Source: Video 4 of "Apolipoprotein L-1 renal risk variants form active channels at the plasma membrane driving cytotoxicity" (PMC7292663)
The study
The authors express APOL1 variants in mammalian cell lines and follow ions and cell condition by live imaging. G1 and G2 are the variants associated with kidney disease risk. In the RUSH system used here, tagged APOL1 is held in the endoplasmic reticulum (ER) until biotin is added, which releases it synchronously.

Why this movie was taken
To view calcium in two compartments of the same cell. CHO cells were co-transfected with RUSH-APOL1 (G1 or G2), GCaMP6f (green, "Cytosol", brighter when cytoplasmic calcium rises) and ER-LAR-GECO (red, "ER", dimmer when ER calcium falls). Columns: cytosol, ER, merge. Rows: three G2 fields (G2-1 to G2-3) above three G1 fields (G1-1 to G1-3). The cells were selected by the authors, not taken at random. Widefield, one image every 5 min, about 0.5 to 12 h after 80 µM biotin; the printed clock is h:min:s. Scale bar 20 µm according to the caption. No untreated or G0 (non-risk variant) cells are shown.

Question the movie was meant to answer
After APOL1 is released from the ER, what happens, if anything, to the cytosolic and ER calcium signals and to the cells, and how do the two signals compare over time?

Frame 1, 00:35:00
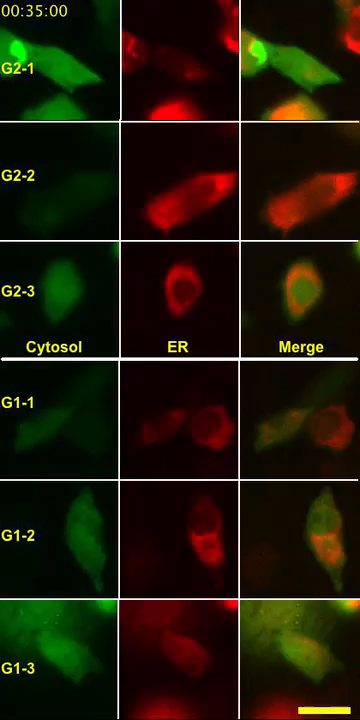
These CHO cells keep calcium in two very unequal pools. SERCA pumps hold ER calcium at hundreds of micromolar, while the pumps and the plasma membrane's calcium exporters keep the cytosol near 100 nM, so any new conductance in either membrane would let calcium run into the cytosol. APOL1 can form cation channels in other work. Here biotin has freed G1 or G2 APOL1 from its ER hook about half an hour ago, and it is probably moving through the Golgi toward the cell surface, though APOL1 itself is not imaged. The paired sensors ask whether cytosolic calcium rises, whether the ER store empties, and in which order.

For now the cells look intact and their stores appear to hold calcium. Most are spread or spindle-shaped with smooth edges, and LAR-GECO marks ER wrapped around a darker nucleus, clearest in G2-3 and massed beside the nucleus in G1-2. GCaMP6f fills the cell body diffusely, very faintly in G2-2. G2-1's central cell pairs a brighter cytosol with a dim ER, but one frame cannot separate early calcium redistribution from unequal sensor expression, so each cell must serve as its own baseline. A very bright, compact body beside it may be a rounded, already stressed neighbour.

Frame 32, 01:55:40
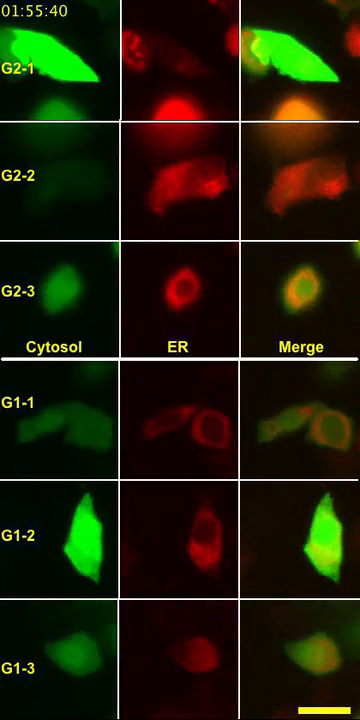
Two of the six featured cells lose control of cytosolic calcium, while the others largely hold it. G2-1's GCaMP6f climbs from the first images, steepens near 1 h and is largely clipped by about 1 h 30 min. G1-2 climbs alongside it, slowly at first and steeply after 1 h, and is nearly clipped by now. Neither signal falls back, so calcium entry probably outpaces export, unlike a brief release that PMCA and SERCA would clear, although spikes between images would be missed.

The ER does not empty in step. G1-2's LAR-GECO, summed over the cell, stays within about 12% of its starting value and still outlines the nucleus, and G2-1's, already faint, is flat. Influx across the plasma membrane, perhaps through newly delivered APOL1, fits better than store release alone. However, LAR-GECO half-saturates near 12 to 24 µM (PMC4214425), far below resting ER calcium, so early partial depletion could be hidden.

G2-2, G2-3, G1-1 and G1-3 show little sustained cytosolic rise; G2-2 only flashes a small spot at one end at 1 h 05 min, gone five minutes later. The timing therefore varies within each genotype, perhaps with APOL1 dose. Both high-calcium cells remain attached and elongated, so calcium rises before any overt collapse.

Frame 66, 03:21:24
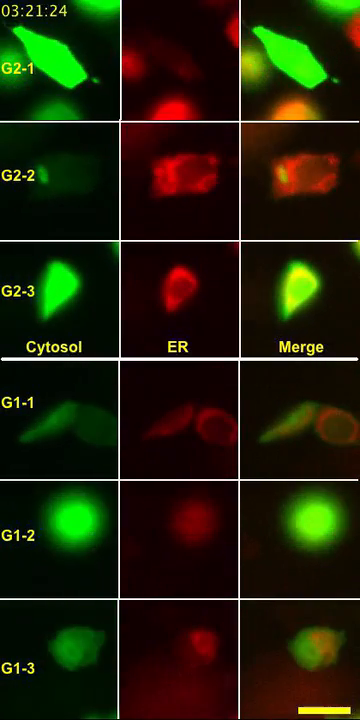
G2-3 now joins the high-calcium cells, and it gives the clearest comparison of the two compartments. Its GCaMP6f creeps up while the cell compacts, steepens from about 2 h 20 min and is close to maximal by about 3 h, while LAR-GECO keeps a bright ring around the nucleus and its summed signal rises by about 15%. Its cytosol therefore fills without visible store depletion, strengthening the case for entry across the plasma membrane, although SERCA refilling could mask a leak and slight spill-over from GCaMP6f could add to LAR-GECO.

G1-2 passes from calcium overload to collapse: it loses its tapered ends from about 2 h 30 min and is a sphere by now. Sustained calcium, perhaps with sodium entry and swelling, probably disrupts its cytoskeleton and adhesions. Its blurred ER is partly a focus effect as it lifts. G2-1, overloaded longer, stays attached, so high calcium does not set a fixed time to rounding.

G2-2's GCaMP6f spot returns at the same end by 2 h 15 min and persists for an hour. Trapped sensor, a thick fold or engulfed debris could explain it, because free calcium would disperse unless entry there is sustained. G1-1 brightens as it narrows to a spindle, but its total GCaMP6f does not rise, so thickening explains this better than calcium. G1-3 remains without a large rise.

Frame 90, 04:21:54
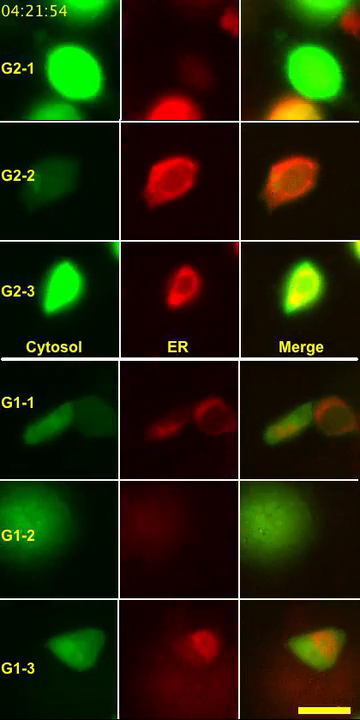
G2-1 now follows G1-2 from calcium overload into collapse, and it does so abruptly. After nearly three hours with GCaMP6f clipped, it is still a tapered, attached cell at 4 h 12 min, yet it is a smooth ovoid ten minutes later. Overload probably weakens adhesions and cytoskeleton until anchorage fails all at once. Its GCaMP6f stays bright, so the plasma membrane still retains this protein and has not grossly ruptured.

G1-2's fall in GCaMP6f is not convincing calcium recovery: both sensors dim together, by about 40%, and spread as the rounded cell drifts out of focus, probably detaching, although sensor leakage could contribute.

G2-3 has stayed near maximal for over an hour with a bright perinuclear LAR-GECO ring, so prolonged cytosolic overload still does not require an emptied store. G2-2 becomes more compact, and its edge spot, after stretching along the cell margin for nearly two hours, fades from 4 h 17 min without a large calcium rise in the cell body; the spot's nature stays open. G1-1 keeps its spindle and G1-3 a compact, angular body; both brighten slightly, but neither shows overload.

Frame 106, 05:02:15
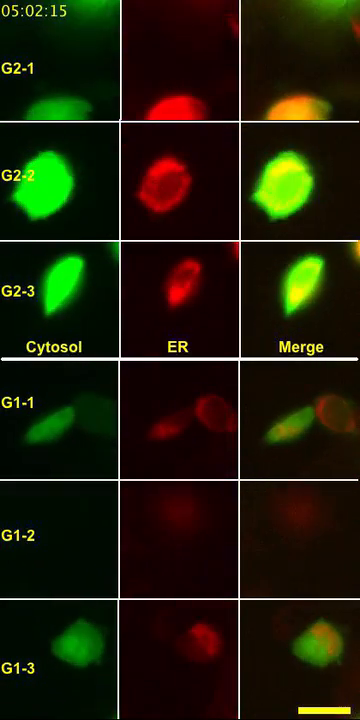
G2-2, the long-quiet G2 cell, now loses cytosolic calcium control. Its GCaMP6f is still dim at 4 h 32 min, clearly raised by 4 h 42 min and clipped by about 4 h 52 min, while its summed LAR-GECO stays level and keeps its perinuclear ring. As in G2-3, this favours entry across the plasma membrane, with store loss too small to desaturate the sensor still possible. The cell pushes out a pointed tail while calcium climbs, then draws it in and becomes compact. Its edge spot briefly returned at 4 h 27 min, shortly before the rise, so local calcium entry is possible, though a thick fold or trapped sensor would look similar.

G1-2 has probably become leaky. Both its sensors brighten again at 4 h 42 min, which shows that the earlier dimming was largely defocus and that the cell still held GCaMP6f. GCaMP6f then falls from 4 h 47 min and is gone at 4 h 57 min, while blurred LAR-GECO persists. Focus alone should weaken both, whereas plasma membrane rupture would release cytosolic sensor before ER-enclosed sensor. G2-1 disappears within five minutes of its last bright image, by lysis or detachment.

G2-3 remains attached after two hours of overload. G1-3 becomes rounder without a large calcium rise, and G1-1 is little changed.

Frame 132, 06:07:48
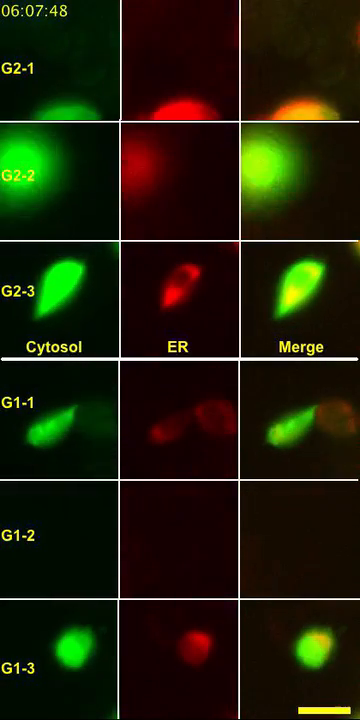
G2-2 goes from calcium overload to loss of anchorage in well under an hour. It is still angular and attached at 5 h 12 min, but smooth, round and blurred ten minutes later. It then drifts, and at 5 h 58 min its two sensor images are offset, as expected if a loose cell moved between exposures. GCaMP6f stays bright, so its plasma membrane still retains cytosolic protein. G2-3, in contrast, remains attached after about three hours of overload, with LAR-GECO still ringing its nucleus; tolerance clearly differs between cells.

The two quieter G1 cells now begin to change. G1-1's GCaMP6f rises by more than half while the cell stays elongated and the same size, so this is probably a genuine calcium rise. Its LAR-GECO dims slightly, but so does its neighbour's, so bleaching could explain this. G1-3 looks more dramatic but is less clear: from about 5 h 20 min it contracts by nearly a third and its GCaMP6f nearly doubles in brightness, yet the total over the cell rises only about 30%. Contraction therefore comes before any large calcium rise, reversing the order seen in the other cells, and concentrated sensor explains much of the brightening. G1-2's last LAR-GECO signal is seen at 5 h 17 min and is gone five minutes later, probably as its remnant floats away.

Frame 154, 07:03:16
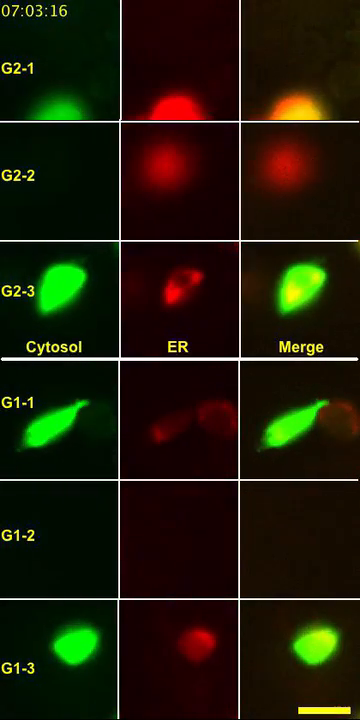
G2-2 now probably loses its plasma membrane barrier, about two hours after cytosolic calcium control failed. Its GCaMP6f is still clipped at 6 h 28 min, weaker by 6 h 33 min and gone at 6 h 38 min, while LAR-GECO persists as a blurred ball with roughly four-fifths of its summed signal. Drift or defocus should affect both sensors, so cytosolic protein has probably leaked out while ER-enclosed protein remains, as proposed for G1-2. LAR-GECO no longer proves a working store, because calcium from the medium could keep it bright.

G1-1 finally enters overload: GCaMP6f climbs over tens of minutes to near clipping while the cell stays elongated and its faint LAR-GECO falls little. G1-3 also approaches clipping without shrinking further, so a genuine calcium rise is likelier than sensor concentration. All six featured cells have therefore shown a cytosolic rise, at very different times.

G2-3, overloaded for four hours, loses its taper and broadens, perhaps through swelling or weakening adhesion, yet keeps its perinuclear LAR-GECO.

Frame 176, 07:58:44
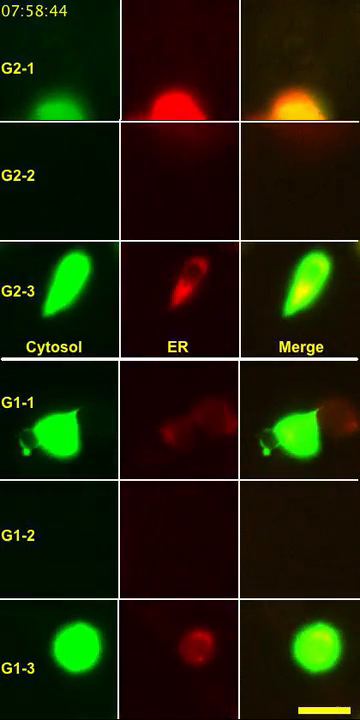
G1-1 and G1-3 now move from calcium overload into failure of cell shape. G1-1 keeps its spindle for the first half hour, then shortens from about 7 h 38 min. By 7 h 43 min the retracting body leaves a dimmer foot at its old tip, and by 7 h 59 min this foot has thinned to bright strands framing a dark gap, with a small bead where the tip was. The bead stays almost in place while the body pulls away, so these are probably retraction fibres and a residual adhesion rather than a pressure-driven bleb. LAR-GECO does not visibly enter them.

G1-3 expands from an angular body to a larger, smooth sphere about 19 µm across, while LAR-GECO stays in a smaller ring within it. Sodium and water entry would explain this, although clipped GCaMP6f glare may exaggerate its size. Both cells retain GCaMP6f, so neither has grossly ruptured.

G2-3 regains a long taper after nearly five hours of overload, so its earlier broadening was reversible rather than the start of collapse. Its perinuclear ER remains distinct, but its summed LAR-GECO has declined by about a quarter over the past three hours, through slow store loss or bleaching. G2-2's blurred remnant drifts nearly out of its field.

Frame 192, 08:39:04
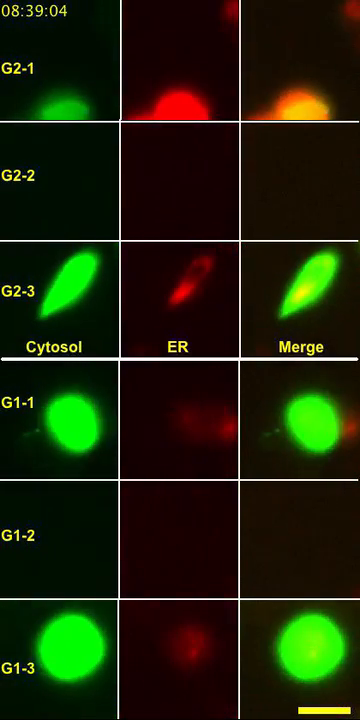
G1-1 now loses its remaining anchorage, while G1-3 swells further. G1-1 keeps one pointed corner until 8 h 09 min, loses it within ten minutes and is a smooth ovoid by now. The strands left at its former tip shrink and fade, as expected of retraction fibres that detach or drain.

G1-3 briefly turns angular, then enlarges steadily from roughly 19 to 26 µm across. Sodium and water entry probably continues, although flattening or glare could contribute. Its LAR-GECO ring breaks down into a dim patch with a bright spot, but the signal summed over the enlarging cell does not clearly fall, so ER spreading or disruption, or defocus, is likelier than abrupt store loss; GCaMP6f spill-over could mask a modest loss. G1-1's LAR-GECO also becomes dim and diffuse. Both cells retain GCaMP6f.

G2-3 remains tapered and attached after more than five hours of overload, its perinuclear LAR-GECO still distinct. G2-2's remnant leaves its field.

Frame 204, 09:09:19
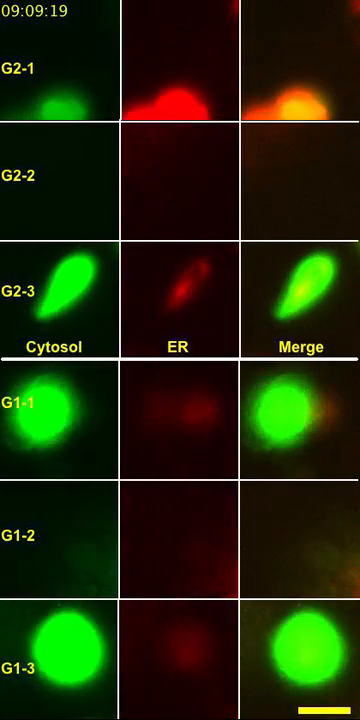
G1-1 now goes from rounded to loose. It becomes a sphere within five minutes, and the thin strands beside it fade by about 8 h 54 min, as if its last ties to the dish release. Its GCaMP6f image then blurs, smears at 9 h 04 min and is compact again five minutes later but displaced, so the cell is probably moving or changing focus, not lysing. LAR-GECO separates at 8 h 44 min into a dim diffuse disc under G1-1 and a brighter patch, probably the neighbour whose ER ringed its nucleus from the start. The two overlap again by 9 h 04 min, so G1-1's own ER is hard to measure.

G1-3 still retains GCaMP6f and enlarges slightly, to about 29 µm, so swelling probably continues, though glare may contribute. Its LAR-GECO spot fades into a weak patch.

After six hours of overload, G2-3's taper blunts and its LAR-GECO looks dimmer while still outlining the nucleus. The summed signal hardly changes, so blurring or spreading explains this better than sudden store loss. Diffuse haze in G2-2 and G1-2 is probably floating material.

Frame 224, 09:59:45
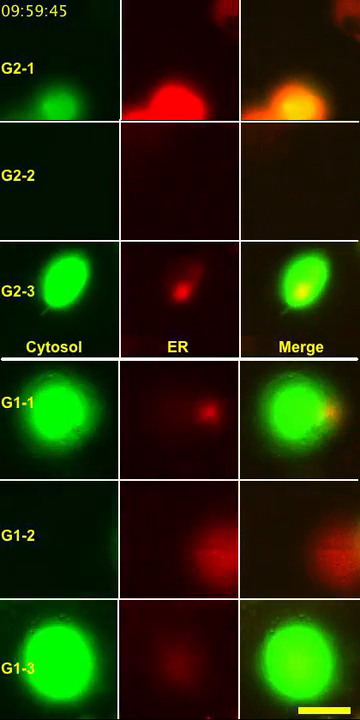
G2-3, the most tolerant cell, finally loses its shape after about six and a half hours of calcium overload. It keeps its taper until 9 h 24 min, but by 9 h 34 min it is an ovoid trailing a thin thread, probably a retraction fibre where the tail was anchored. GCaMP6f remains clipped, so the plasma membrane has not grossly ruptured. LAR-GECO gathers into a bright spot toward the former tail while the rest dims; the summed signal falls only about 10%, so the sensor is mostly redistributed. The ER is probably collapsing or being compacted, though uneven store loss is possible.

G1-1 shifts back and forth but stays nearby, as a loose or partly tethered cell would. A faint LAR-GECO disc moves with it, while the brighter adjacent patch stays behind, so the patch is probably the neighbouring cell whose ringed ER was visible earlier. G1-3 also shifts; its outline grows to about 33 µm at 9 h 45 min and is back to about 31 µm by now, so focus and glare contribute to its apparent size. Both retain GCaMP6f. The blurred LAR-GECO body entering G1-2's field is probably floating material.

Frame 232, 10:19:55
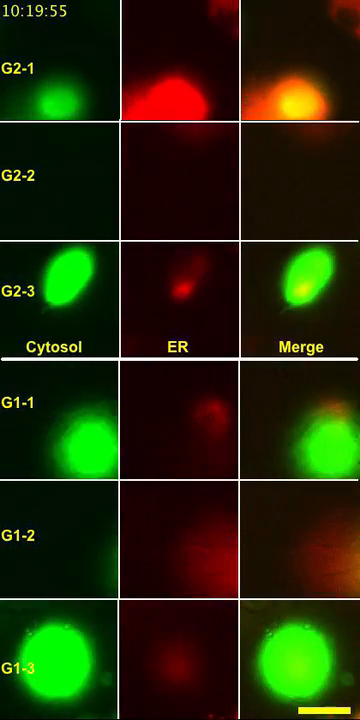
The surviving overloaded cells have reached a late plateau: their calcium is uncontrolled, but their membranes still hold protein. G1-1 is now clearly loose. Its GCaMP6f shifts, becomes diffuse and patchy at about 10 h 10 to 10 h 15 min, then is compact and clipped again, but displaced. Lysed cytosol could not regather, so movement or defocus explains the dimming. The neighbouring LAR-GECO patch opens from a spot into a weak arc but stays behind, as expected of a separate cell with ER around its nucleus.

G2-3 stays ovoid and narrows slightly, still trailing its thread. Its ER spot persists, so the ER collapse has not progressed to visible loss of the compartment. G1-3 holds near 30 µm across with only weak central LAR-GECO. Small beads on its rim are now sharper and may be tiny blebs or stuck debris; swelling appears to have stalled.

The floating body in G1-2's field fades by spreading, probably defocus rather than ER calcium loss.

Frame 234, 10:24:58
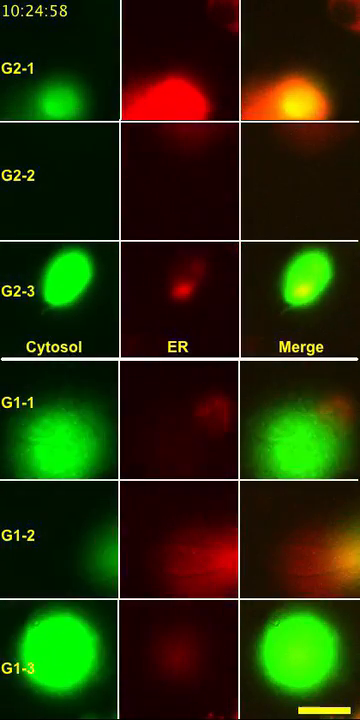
The overloaded cells stay on their late plateau, and the one clear change in this five-minute step is the movement of unanchored cells. G1-1 swings back across its field, and its GCaMP6f spreads into a wide, grainy halo around a still-bright core. The same cell regathered after a similar blur minutes ago, so it has probably lifted or shifted out of focus rather than lysed. The adjacent LAR-GECO patch again stays behind.

The floating body at the edge of G1-2's field brightens again in LAR-GECO, supporting defocus for its earlier fading. It now also shows clear GCaMP6f, so it is probably a detached cell that still holds cytosolic protein, not G1-2's leaky remnant.

G1-3 shifts and looks marginally larger, but most of its rim beads are no longer distinct; such quick loss fits debris or focus better than growing blebs. G2-3 keeps its ovoid shape, clipped GCaMP6f and compact ER spot, so its ER collapse has not visibly advanced.

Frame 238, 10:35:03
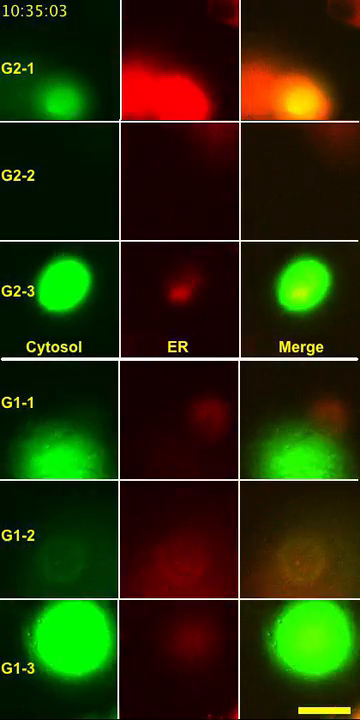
G2-3 now completes its rounding, about eight hours after its cytosolic calcium first rose. It goes from a narrow ovoid to a nearly round cell over ten minutes, and the thread at its former tail is no longer visible, so this last retraction fibre has probably released or been drawn in. GCaMP6f stays clipped, which means the plasma membrane still holds cytosolic protein even as anchorage fails. Its LAR-GECO spot dims slightly but stays at the former tail pole, so the compacted ER persists as a compartment.

G1-3 shifts across its field with its weak LAR-GECO patch, which therefore probably belongs to it. Small beads show again along one side and travel with the rim, so they are probably attached blebs or stuck debris that moved out of focus earlier. The cell's size barely changes.

G1-1 drifts away from the neighbouring LAR-GECO patch, still blurred. The floating cell leaves G1-2's field, where a faint ring appears in both sensors: possibly a ghost cell, but equally a defocused particle.

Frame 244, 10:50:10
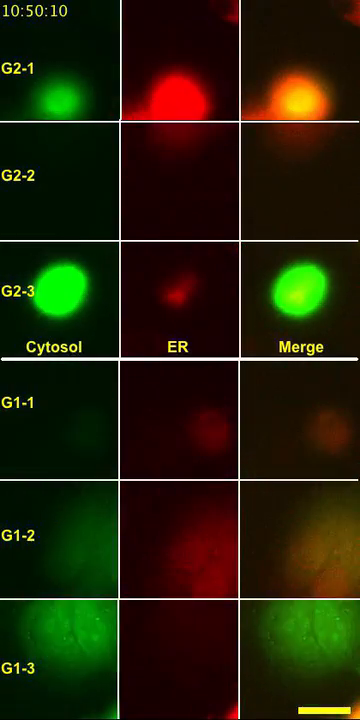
G1-1 and G1-3 now leave the late plateau, but by different routes, and neither proves membrane rupture. G1-1's blurred GCaMP6f image shifts toward the neighbouring LAR-GECO patch, is weaker and grainier by 10 h 45 min and is nearly gone five minutes later. Since this cell was already loose, it has probably floated away, though lysis, with loss of cytosolic sensor, would look similar and its own LAR-GECO is too faint to decide. The neighbour remains as a faint disc in LAR-GECO with almost no GCaMP6f, so it has not joined the overload.

G1-3 changes more abruptly. Its GCaMP6f is clipped until 10 h 45 min, then becomes a wide, dim, grainy patch with dark creases as its LAR-GECO disappears. Loss of both signals fits a cell lifting out of focus better than selective leakage of cytosol, and G1-1 regathered after a similar blur. Sudden lysis remains possible.

G2-3 stays rounded with clipped GCaMP6f and a compact ER spot, so its barrier still holds. Hazy bodies in G1-2's field carry both signals, probably defocused floating cells or remnants.

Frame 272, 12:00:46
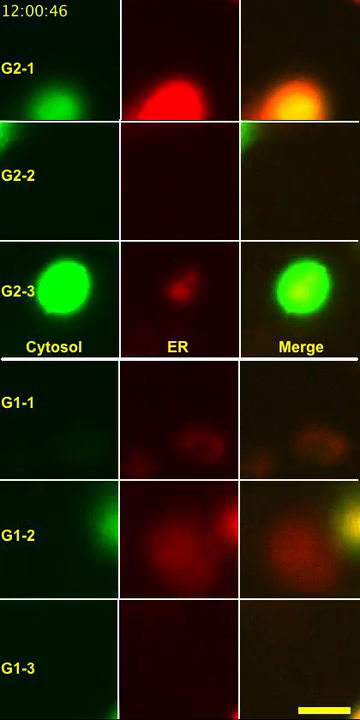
Of the six featured cells, only G2-3 remains identifiable, and its plasma membrane still holds GCaMP6f more than nine hours after cytosolic calcium rose. Its signal stays clipped. LAR-GECO keeps a compact, uneven patch, although its summed signal is now about half the peak reached between 4 and 5 h; slow store loss, sensor loss and bleaching cannot be separated. Rounding and ER collapse have not led to visible rupture.

G1-3 has probably floated away: its GCaMP6f is gone by 10 h 55 min, returns as grainy haze at 11 h 10 min, then disappears. That return weakens sudden lysis, if it is the same cell. G1-1 does not return. The LAR-GECO patch beside it opens into an oval around a darker centre, consistent with the neighbour's ER around its nucleus, as in the early images; this cell has outlasted G1-1 without visible overload.

Two blurred bodies separate in G1-2's field. One carries both sensors; the other has mainly LAR-GECO, as a leaky remnant would, though low cytosolic calcium or weak GCaMP6f expression would look similar.

Across the movie, sustained cytosolic overload preceded any obvious ER emptying in both genotypes. Without G0 or untreated cells, these fields cannot attribute it to APOL1.

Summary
These CHO cells normally keep cytosolic calcium low and ER calcium high. All six featured cells lost that control after APOL1 release, at very different times. GCaMP6f was already climbing within the first hour in G2-1 and G1-2, and rose steeply from about 2 h 20 min in G2-3 and 4 h 40 min in G2-2. G1-1 and G1-3 brightened gradually after 5 h, G1-3 partly because it shrank, and neared clipping around 7 h. None clearly recovered, so entry probably outpaced export. LAR-GECO did not measurably fall during the steep rises of the best-resolved cells.

Loss of shape and anchorage usually followed: G1-2 rounded by 3 h 20 min, G2-1 at about 4 h 20 min, G2-2 by 5 h 22 min and G1-1 by 9 h. G2-3 stayed attached and tapered until about 9 h 24 min and rounded by 10 h 35 min, while its LAR-GECO gathered into a compact patch. G1-3 contracted before its large calcium rise, then swelled to about 30 µm across. By 12 h only G2-3 remained identifiable, still holding GCaMP6f; the others had lysed or floated away.

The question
Partly answered. Cytosolic calcium rose and stayed high in all six cells without matching early ER dimming. G2-3 (2 h 20 min to 5 h 02 min) and G2-2 (4 h 32 min to 5 h 02 min) show this best: GCaMP6f clips while summed LAR-GECO rises slightly or stays level. G2-3's LAR-GECO then halves slowly over about seven hours, which bleaching, sensor loss or late store loss could explain. Entry across the plasma membrane therefore fits best. It is not proven: LAR-GECO half-saturates at 12 to 24 µM (PMC4214425), so a partial fall from hundreds of micromolar could be hidden, and a HEK293 study of G1 found ER depletion and named the ER store as the main source (PMC10904047). Extracellular calcium was not tested here. Clipping hides the size of the rise. With six selected cells and no G0 or untreated control, the movie cannot attribute these changes to APOL1 or compare G1 with G2. In the paper's companion CHO movie with GCaMP6f alone, the G1 and G2 fields given biotin reach clipping, whereas most no-biotin and G0 fields do not.

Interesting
1. Delay and tolerance vary separately. G2-2 overloaded late but rounded within about 40 min; G2-3 tolerated overload for more than six hours. APOL1 dose may set the delay, and sodium load, ATP or adhesion the tolerance. The variation is clear, the causes speculative. Test: image tagged APOL1, sodium and ATP per cell, with an unsaturated calcium sensor.

2. GCaMP6f disappeared before LAR-GECO in G1-2 (by 4 h 57 min) and G2-2 (by 6 h 38 min), within about ten minutes each, while G2-2 kept about four-fifths of its LAR-GECO. Plasma membrane rupture may precede loss of the ER compartment. Fairly sure, because the loss was selective, though both cells were blurred. Test: a membrane-impermeant DNA dye, calcium-insensitive cytosolic and ER proteins, and z-stacks.

3. Two neighbours do not overload. One at the edge of G2-1's field keeps bright LAR-GECO and unclipped GCaMP6f to 12 h, though it becomes rounder. Another, beside G1-1, keeps its ER signal with very dim GCaMP6f after G1-1 is lost. They may carry little APOL1, arguing against uniform phototoxicity or biotin toxicity. Low confidence: two cells, one partly visible and one with little cytosolic sensor. Test: APOL1 staining after imaging, plus no-biotin and sensor-only controls.

